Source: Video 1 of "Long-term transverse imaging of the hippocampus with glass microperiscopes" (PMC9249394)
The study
The authors implant a small glass microperiscope (a square base plus a right-angle prism with a reflective hypotenuse) in the mouse brain, so that a two-photon microscope above the head can view the transverse plane of the hippocampus. They use it to study dendritic spines and neuronal activity.

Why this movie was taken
It demonstrates the imaging approach in one Slc17a7-GCaMP6s mouse, in which excitatory neurons express the calcium indicator GCaMP6s (greyscale, brighter when calcium rises). It is a single panel. The view starts in superficial cortex in front of the microperiscope, is then moved through the microperiscope to the hippocampus, and zooms in on subfields CA1, CA3 and DG (dentate gyrus). Printed labels name the region or step, for example "L2/3 Neocortex" and "DG Imaging". Position and zoom therefore change during the movie. The larger implant (1.5 mm face) was probably used, but this is not stated for this movie. Scale, playback speed and elapsed time are not given.

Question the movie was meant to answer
What can be seen, in cortex and in each hippocampal subfield, when imaging this mouse through the microperiscope?

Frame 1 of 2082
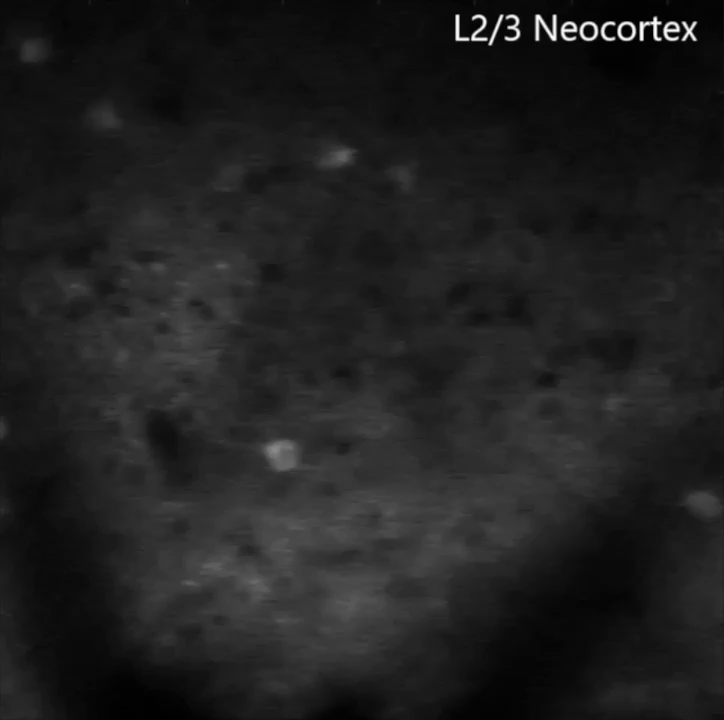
Excitatory neurons of superficial neocortex, in layer 2/3, make up this tissue: they express GCaMP6s under control of Slc17a7 (the gene for the vesicular glutamate transporter VGLUT1), so a cell brightens when spikes open voltage-gated channels and calcium enters. In other work, layer 2/3 pyramidal cells fire sparsely, and GCaMP6s decays over a second or so, so brief bursts appear as slow flashes. The view will then pass through the microperiscope to the hippocampus, where dentate granule cells, CA3 and CA1 form a connected circuit lying in the transverse plane. The movie asks whether cells and their activity can be resolved in each.

At this moment most of the cortex is probably near resting calcium. Only a handful of somata stand out, one of them compact and clearly brightest, above a dim, grainy neuropil of intermingled dendrites and axons. That cell may have fired recently, but a single frame cannot exclude high expression or indicator filling its nucleus. Small dark spots in the neuropil are probably quiet somata, nuclei, unlabelled cells or capillaries cut in cross-section; the larger elongated gap is probably a vessel. The broad dark bands at the lower edges are probably shadows of surface vessels, whose blood absorbs light, so darkness there does not mean silent neurons.

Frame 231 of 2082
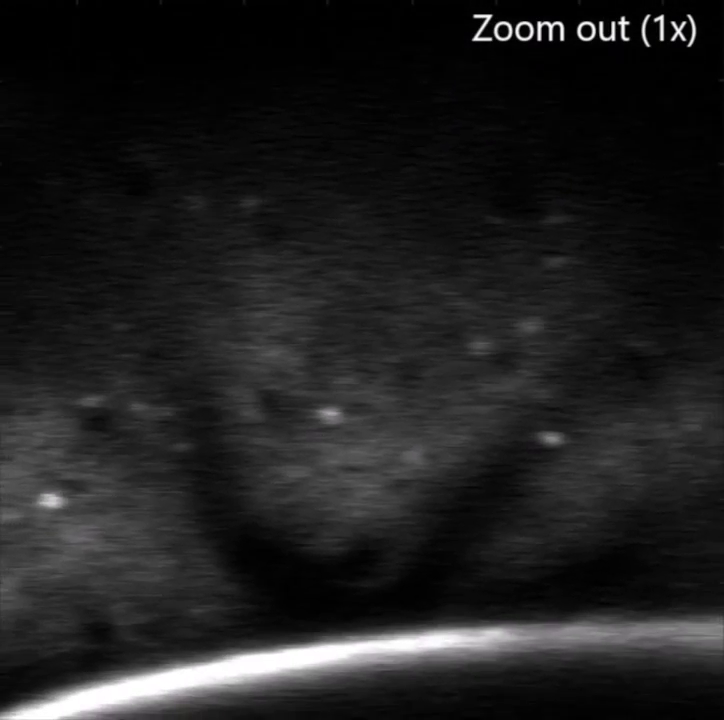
Layer 2/3 pyramidal cells are firing in two ways: mostly as scattered cells in their own episodes, and once as a large group. The compact cell singled out earlier brightens, sinks almost into the neuropil, and does so again at least twice more, with a thin process, probably a dendrite, lit beside it. Steady high expression therefore cannot explain its brightness: calcium, and so probably spiking, is changing. A neighbour between it and the implant flashes near its first peak. In the neuropil-rich patch, an elongated process flares early and a separate bright soma persists later.

Around frames 57–65 a dozen or more somata, spread across the half of the field farther from the implant, light together and are mostly dim again within a few frames, while the compact cell stays near baseline. Dark vessels and holes keep their places to within a pixel, so tissue movement explains this poorly. Shared input or a change in behavioural state probably recruited the group, though neither is measured.

The view then widens, so cells look smaller without having changed. The dark bands join into a V, supporting shadows from branching surface vessels. The intense curved band bordering the cortex is probably autofluorescent tissue or material at the implant edge, not neuronal activity.

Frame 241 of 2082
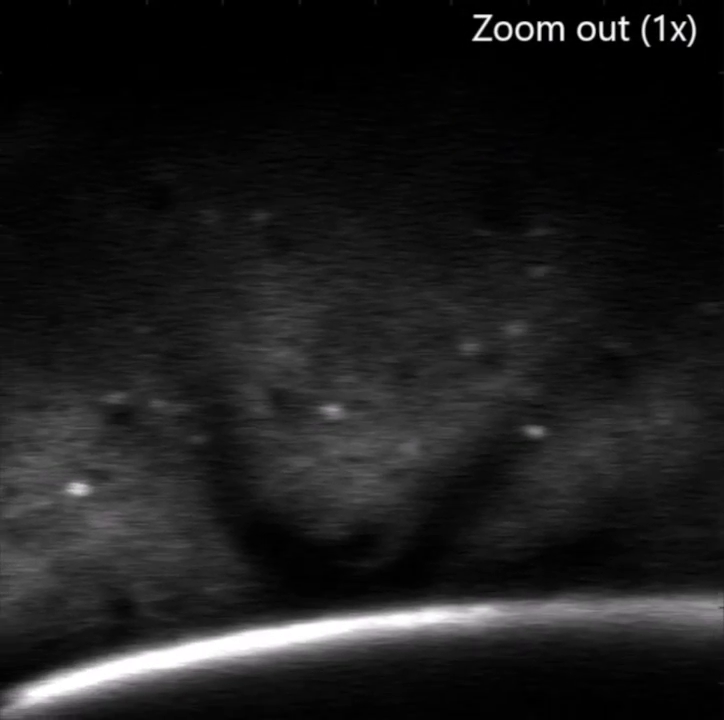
The layer 2/3 neurons are seen at one captured instant here: the same picture, down to its fine grain, is shown at decreasing magnification, so it cannot report whether calcium rose or fell. The same few cells necessarily stay bright in the same order, led by one beside the vascular shadow, then one in the neuropil patch and one across the other arm of the shadow. Neurons, neuropil and vessel shadows draw together toward the centre of the view because of the widening, not because the tissue moves, and the slight dimming shared by cells and neuropil is no evidence of a drop in firing.

Recent spiking, high GCaMP6s expression or indicator-filled nuclei could each explain the bright cells at this instant. The wider view does show that they are scattered among many dim ones, in keeping with the sparse firing seen between the group event earlier. The band at the cortical border has no cell-like texture, which supports a non-neuronal source.

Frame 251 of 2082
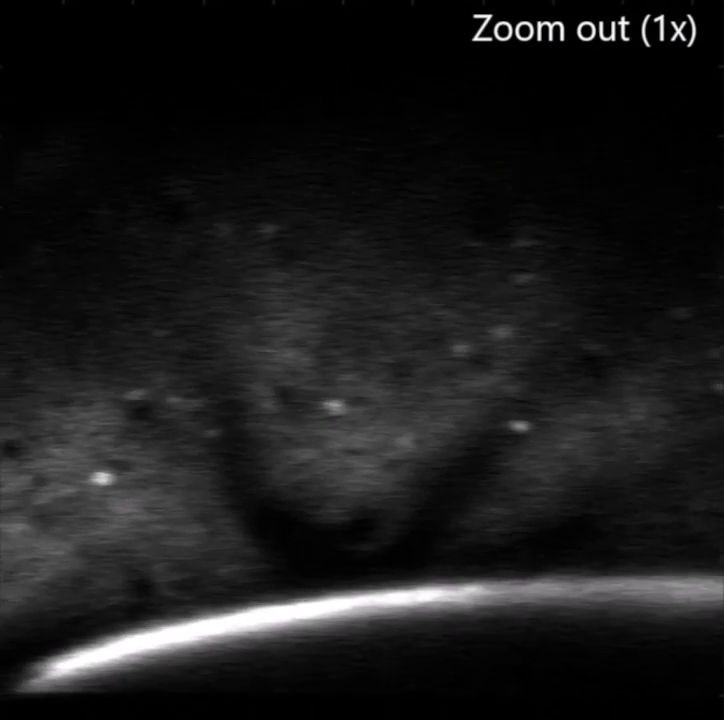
The layer 2/3 neurons are still shown at the same captured instant, so their unchanged ranking says nothing about firing. Three cells stand out, one on each side of the V-shaped vascular shadow and one between its arms. Distances between cells shrink by the same proportion along and across the tissue, as magnification alone would produce. The faintest somata, far from the implant edge, become harder to see, probably because each now covers fewer pixels in a dimmer part of the field, so their fading is not evidence that they fell silent.

The tissue newly brought into view looks much the same: mostly dim neuropil, a faint soma-like spot at one margin and a round dark gap at the other, probably a vessel in cross-section. Sparse bright cells thus remain the pattern over a larger area, though a single instant cannot tell recent firing from high GCaMP6s expression.

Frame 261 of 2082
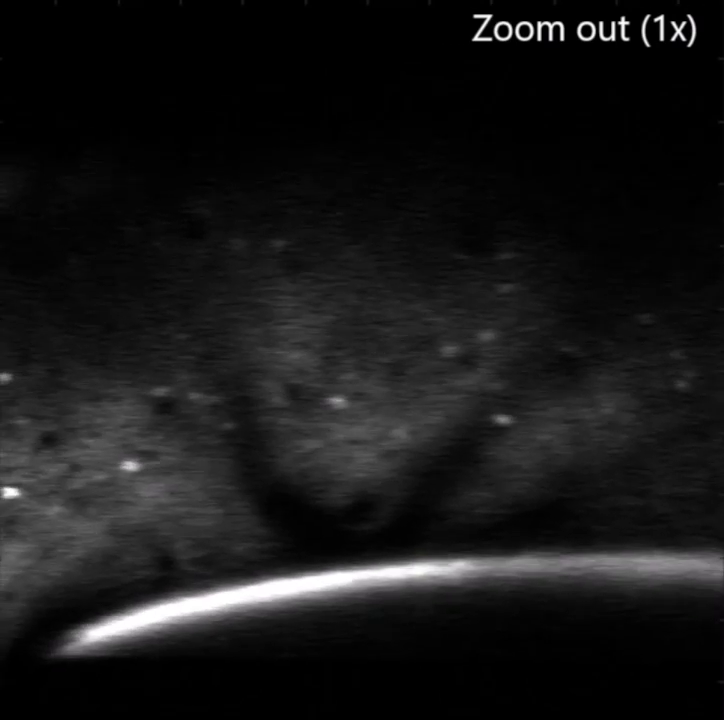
The cortex is revealed more widely at the same captured instant, so the cells already in view cannot flash or decay. The three cells around the V-shaped vascular shadow simply lie closer together as the view widens.

The widening brings in two more bright, soma-sized cells, far out in the neuropil on the side where the border band tapers. One is at least as bright as any other neuron in this picture. They are newly sampled cortex and not cells starting to fire; recent spiking or high GCaMP6s expression could explain either. At the opposite margin, two faint somata lie close together. Bright cells are therefore still a small minority, but their spread is uneven, with the denser group in the brighter neuropil. Better light delivery there, away from the vessel shadows, probably contributes, so this need not mean that the local circuit is more active.

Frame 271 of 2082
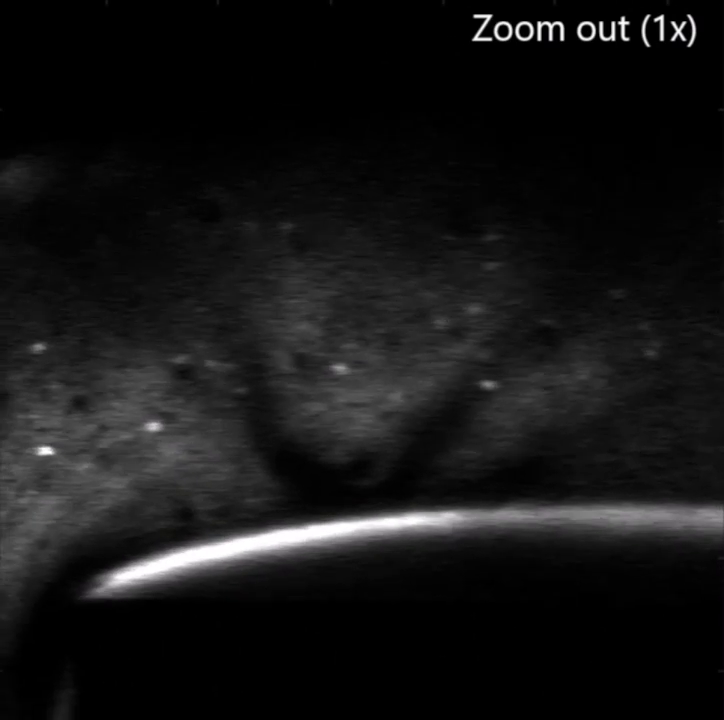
The layer 2/3 neurons remain a snapshot of one instant. Both recent arrivals are now fully in view and well clear of the margin, but a held picture cannot reveal whether they fired recently or simply express much GCaMP6s. The one at the far side of the neuropil patch is the brightest of the five prominent cells.

The extra tissue adds no comparably bright neuron, so the sparse pattern holds. Neuropil now appears to continue around the tapering end of the bright border band and along its side, separated from it by a dark strip. Cortex therefore probably wraps around a corner of the implant; the strip may be shadow or unlabelled tissue. The black area beyond the band has no cells or neuropil texture, as expected if glass lies there, and the faint streak in it is probably another implant edge. The diffuse glow now more fully in view at the opposite, dim end of the cortex has no resolvable somata, so it cannot be read as activity.

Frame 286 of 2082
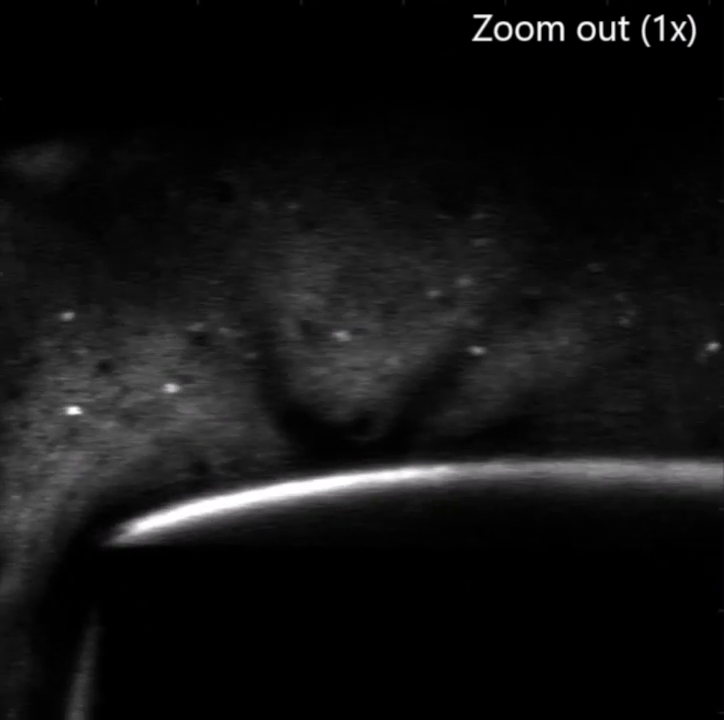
The cortex around the implant corner comes into view at the same captured instant, so the map of cells grows but their activity cannot be followed. Spacing between the five bright cells shrinks by about 9% in both directions, as magnification alone would produce.

A sixth bright, soma-sized neuron enters the view at the dim lateral margin, beyond the vascular shadow and opposite the bright neuropil patch. It is newly sampled and not a cell starting to fire. Its isolation in dim neuropil shows that bright cells are not confined to the well-lit patch, so surrounding neuropil brightness does not predict which cells stand out.

The view now extends mainly toward the implant and sideways. The faint streak lengthens into a side edge, roughly perpendicular to the curved border band, and dim neuropil continues along its outer side. This strengthens the reading of cortex wrapping around an implant corner. The enclosed black area still shows no neurons, and hippocampus is not yet visible.

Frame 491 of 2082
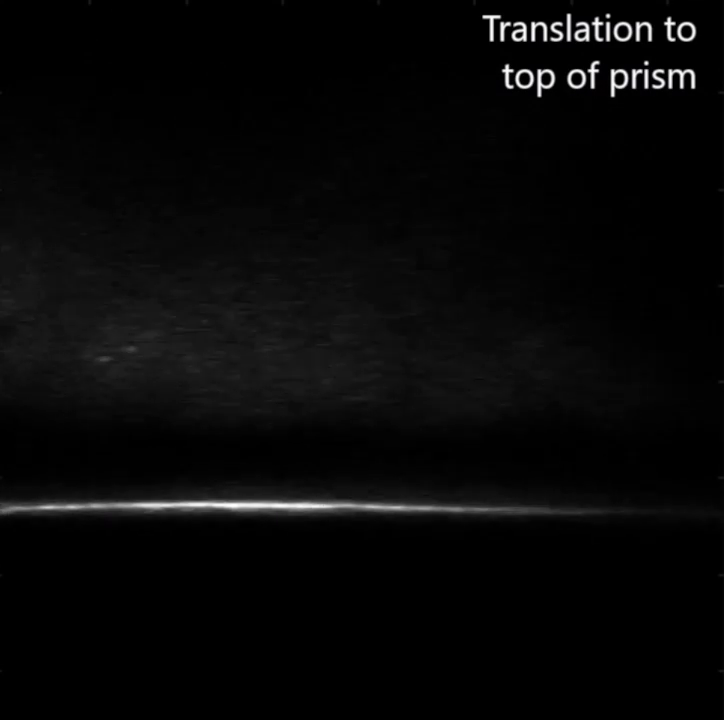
The cortical neurons in view are now a different set, because focus has moved to another depth, probably deeper, and then sideways along the implant face. The bright layer 2/3 cells drop out while other somata take their place, so this is not those cells falling silent. The neuropil dims almost to black during refocusing, then returns in one jump as the sideways move begins; laser power or display range was probably raised, so the jump is not neurons becoming active. The V-shaped shadow blurs and is lost, as expected if it is cast by surface vessels lying well above the focal plane.

During the sideways move, one compact neuron can be followed across the view at a constant distance from the implant edge, with fluctuating brightness. At the end, a weaker spot lies where it should be, beside a neighbour that has moved along with it; its calcium may have fallen while the neighbour's rose, but a small focus shift would look similar.

The border band thins, straightens and loses more than half its brightness during refocusing, but fades far less than the neuropil, again favouring a non-neuronal source at the implant edge. The dark strip beside it widens and then holds its width, probably because the edge blocks more of the light cone at depth, although neuron loss from implantation cannot be excluded. Hippocampus is not yet visible.

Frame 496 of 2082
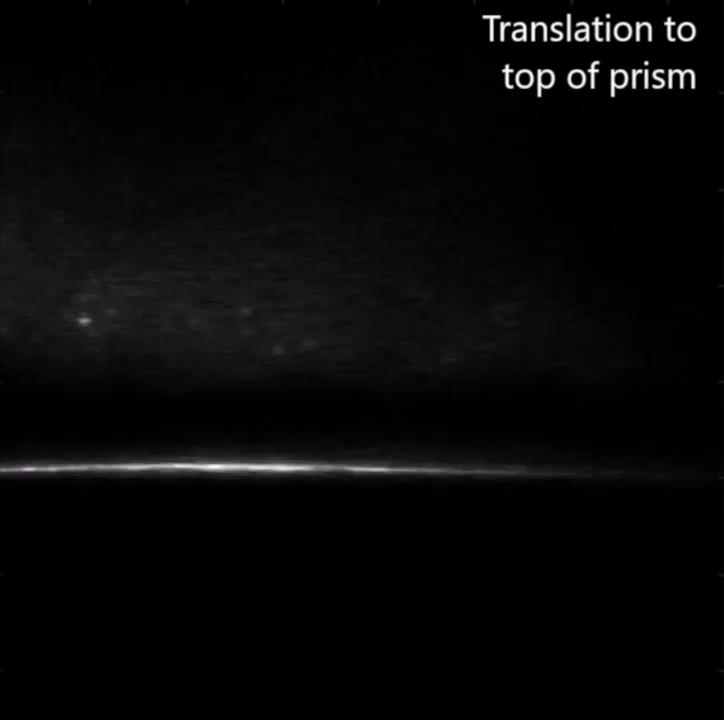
The cortical neurons beside the implant move as one rigid sheet while the view is stepped first sideways, then toward the implant. The paired spots keep their spacing, and both keep their distance from the bright border band, so the tissue is not deforming. They are therefore probably two separate neurons or processes, not one cell blurred by motion.

Within the pair, the member nearer the tissue margin brightens and becomes compact while its neighbour fades to a faint spot. This could be a calcium rise in one cell as calcium decays in the other, in keeping with the out-of-step firing seen earlier. However, several weak somata farther along the cortex also become clearer by the end. A slight focus shift, or less blurring as the stage settles, probably explains much of this, so no cell can be confidently called newly active.

The dark strip keeps its width, and the black region beyond the band still shows no neurons; hippocampus is not yet visible.

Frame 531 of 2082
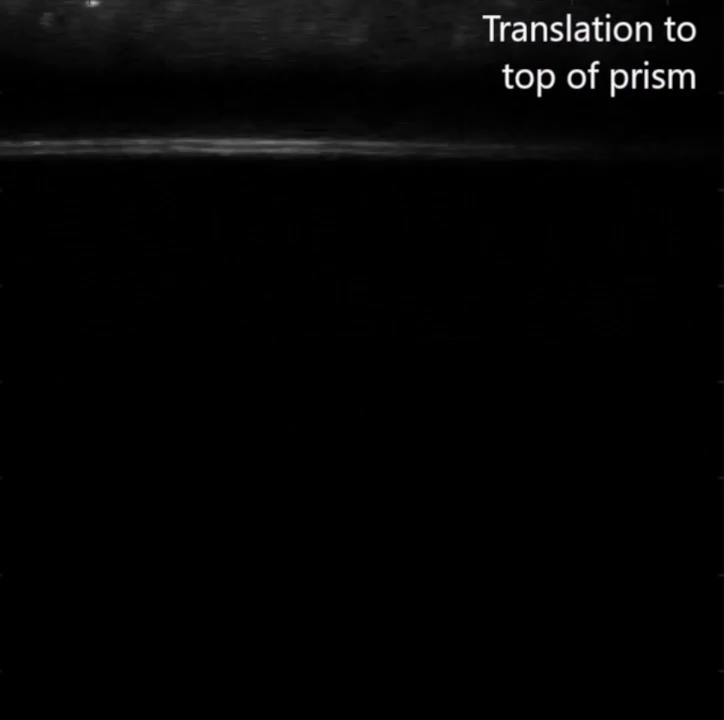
The cortical neurons show no clear calcium event as the view is translated off the tissue and over the implant. The brightest cell, its weaker neighbours and the border band move together, keeping nearly the same spacing, so the cortex is being carried rigidly out of view and is neither deforming nor falling silent.

That cell appears by turns compact, faint and split into two spots along the direction of travel, but its brightness recovers within a few frames. The band also splits into paired lines in some frames, including the last, by a similar distance, and dims as it does so. Such doubling probably comes from averaging images while the stage moves, so the cell's flicker is not good evidence of spiking. The neighbour seen earlier lay off to the side of the cell and kept that offset while the stage moved, so it still counts as a separate neuron.

Most of the view is now black, without somata or neuropil, as expected over glass with the focus still short of the hippocampus.

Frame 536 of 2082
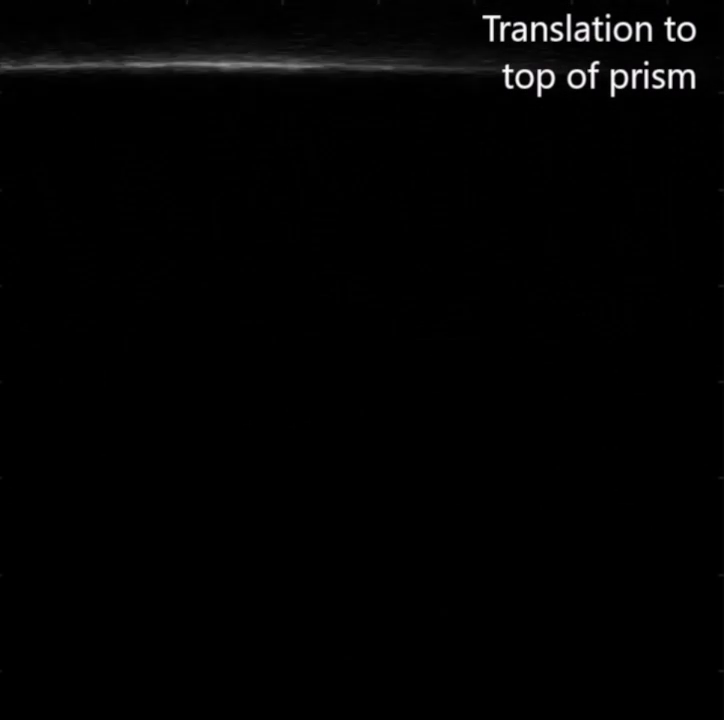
The last cortical neurons have been carried out of view, so nothing in this interval can report calcium. The bright soma and the neuropil leave across the margin together with the shift of the border band, which means the layer has moved out of sight and has not gone quiet. The band advances in the first frames and then holds nearly still as the translation pauses.

The band returns to a single thin line right after being doubled, which supports reading the doubling, and probably the cell's earlier splitting, as averaging during motion. A weak haze spreads from it into the dark strip on the tissue side but stops abruptly on the implant side, as expected if the band is autofluorescent tissue or material against the outer face of the glass.

The rest of the view shows no somata or neuropil even when brightened. Light is probably focused within the prism, short of the hippocampus, so this blackness says nothing about hippocampal activity.

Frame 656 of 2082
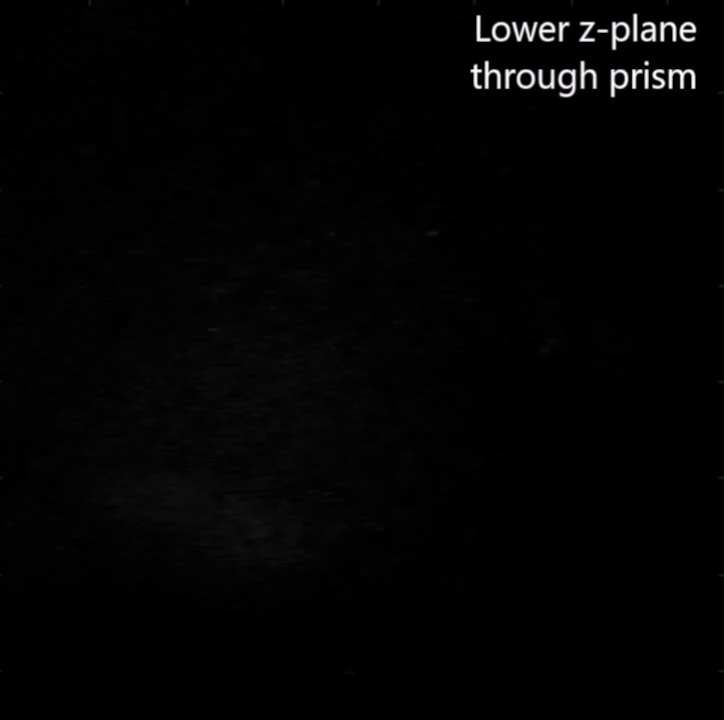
Hippocampal tissue is probably now coming into focus beyond the vertical face of the prism, though no subfield can be identified yet. As the focal plane is lowered, the reflected light path carries the focus outward through the glass into the tissue. The view stays black at first, then a faint patch appears and brightens in the same place, with grainy signal spreading around it. This supports the earlier reading that the blackness was focus still inside the prism and not silent neurons. The shared emergence of patch and surroundings likewise reflects focus, perhaps with more laser power, and not a wave of calcium.

The brightest tissue forms a short oblique band. It could be part of a packed cell-body layer or dense GCaMP6s-expressing neuropil, but no somata are resolved within it. The scattered compact specks may be neurons or processes, or autofluorescent material and reactive cells near the glass; seen clearly only at the end, they cannot report firing. The dark margins probably reflect limited light through the prism, so they do not show that neurons are absent.

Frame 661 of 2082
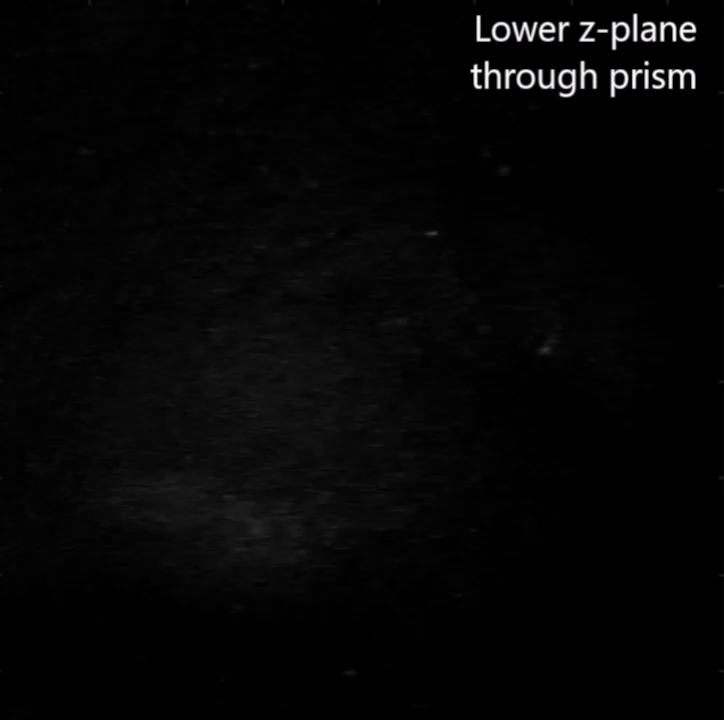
The hippocampal tissue, if that is what this is, keeps emerging in place as the focus is pushed farther beyond the prism face. The oblique band and the dim neuropil-like area above it both roughly double in brightness while holding their positions, though both are still faint. A focal plane lowered through the prism should move along the light path into the tissue without sliding sideways across it, so this is what deeper focus would produce. Raised laser power could contribute. A gain shared this widely is poor evidence for neuronal firing.

The compact specks sharpen too, but not equally. The one with a hint of a tail, far from the band, gains more than the tissue around it, and others gain about as much as their surroundings. They probably lie at slightly different depths and come into focus in turn, although calcium changes in small processes cannot be excluded. Their fixed positions show that they are real structures and not noise. Still no somata resolve in the band, so neither a cell layer nor a subfield can be named.

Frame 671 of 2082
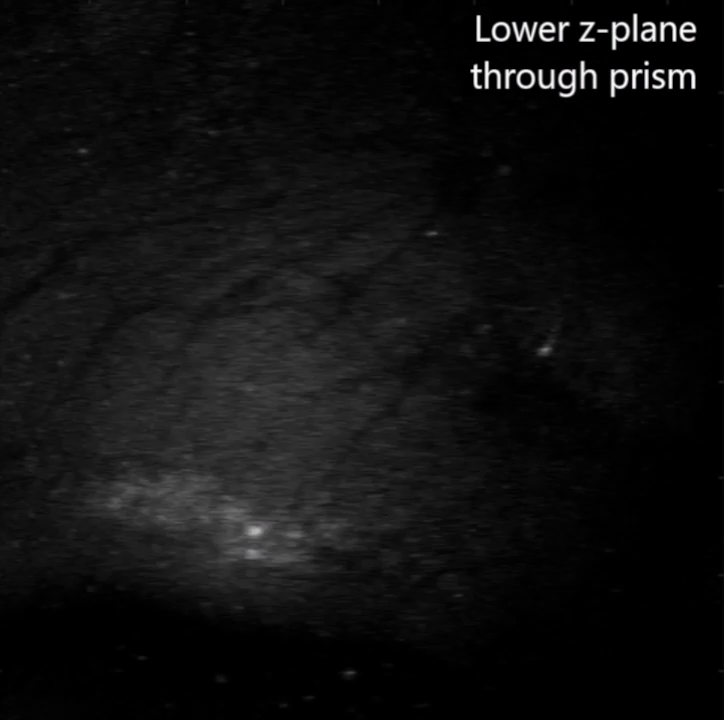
The hippocampal tissue is now resolving into distinct compartments as the focus goes deeper beyond the prism face. The oblique band is probably a cell-body layer, because it becomes granular and two compact, soma-sized spots stand out in it: first one that was a faint blur, then a weaker one just below. Both brighten steadily, and more than the band around them. Coming into focus would do this, so calcium entry is possible but not shown.

The broad, even area above the band is probably neuropil packed with GCaMP6s-filled dendrites and axons. Narrow, dark, oblique lines now cross it, probably blood vessels, which exclude the indicator and absorb light. A layered arrangement of somata and neuropil fits hippocampus, but the subfield remains uncertain.

Two specks above and beside the neuropil barely brighten while the tissue gains strongly, so they may lie nearer the glass. The compact spot with a thin tail sharpens and could be a cell with a process.

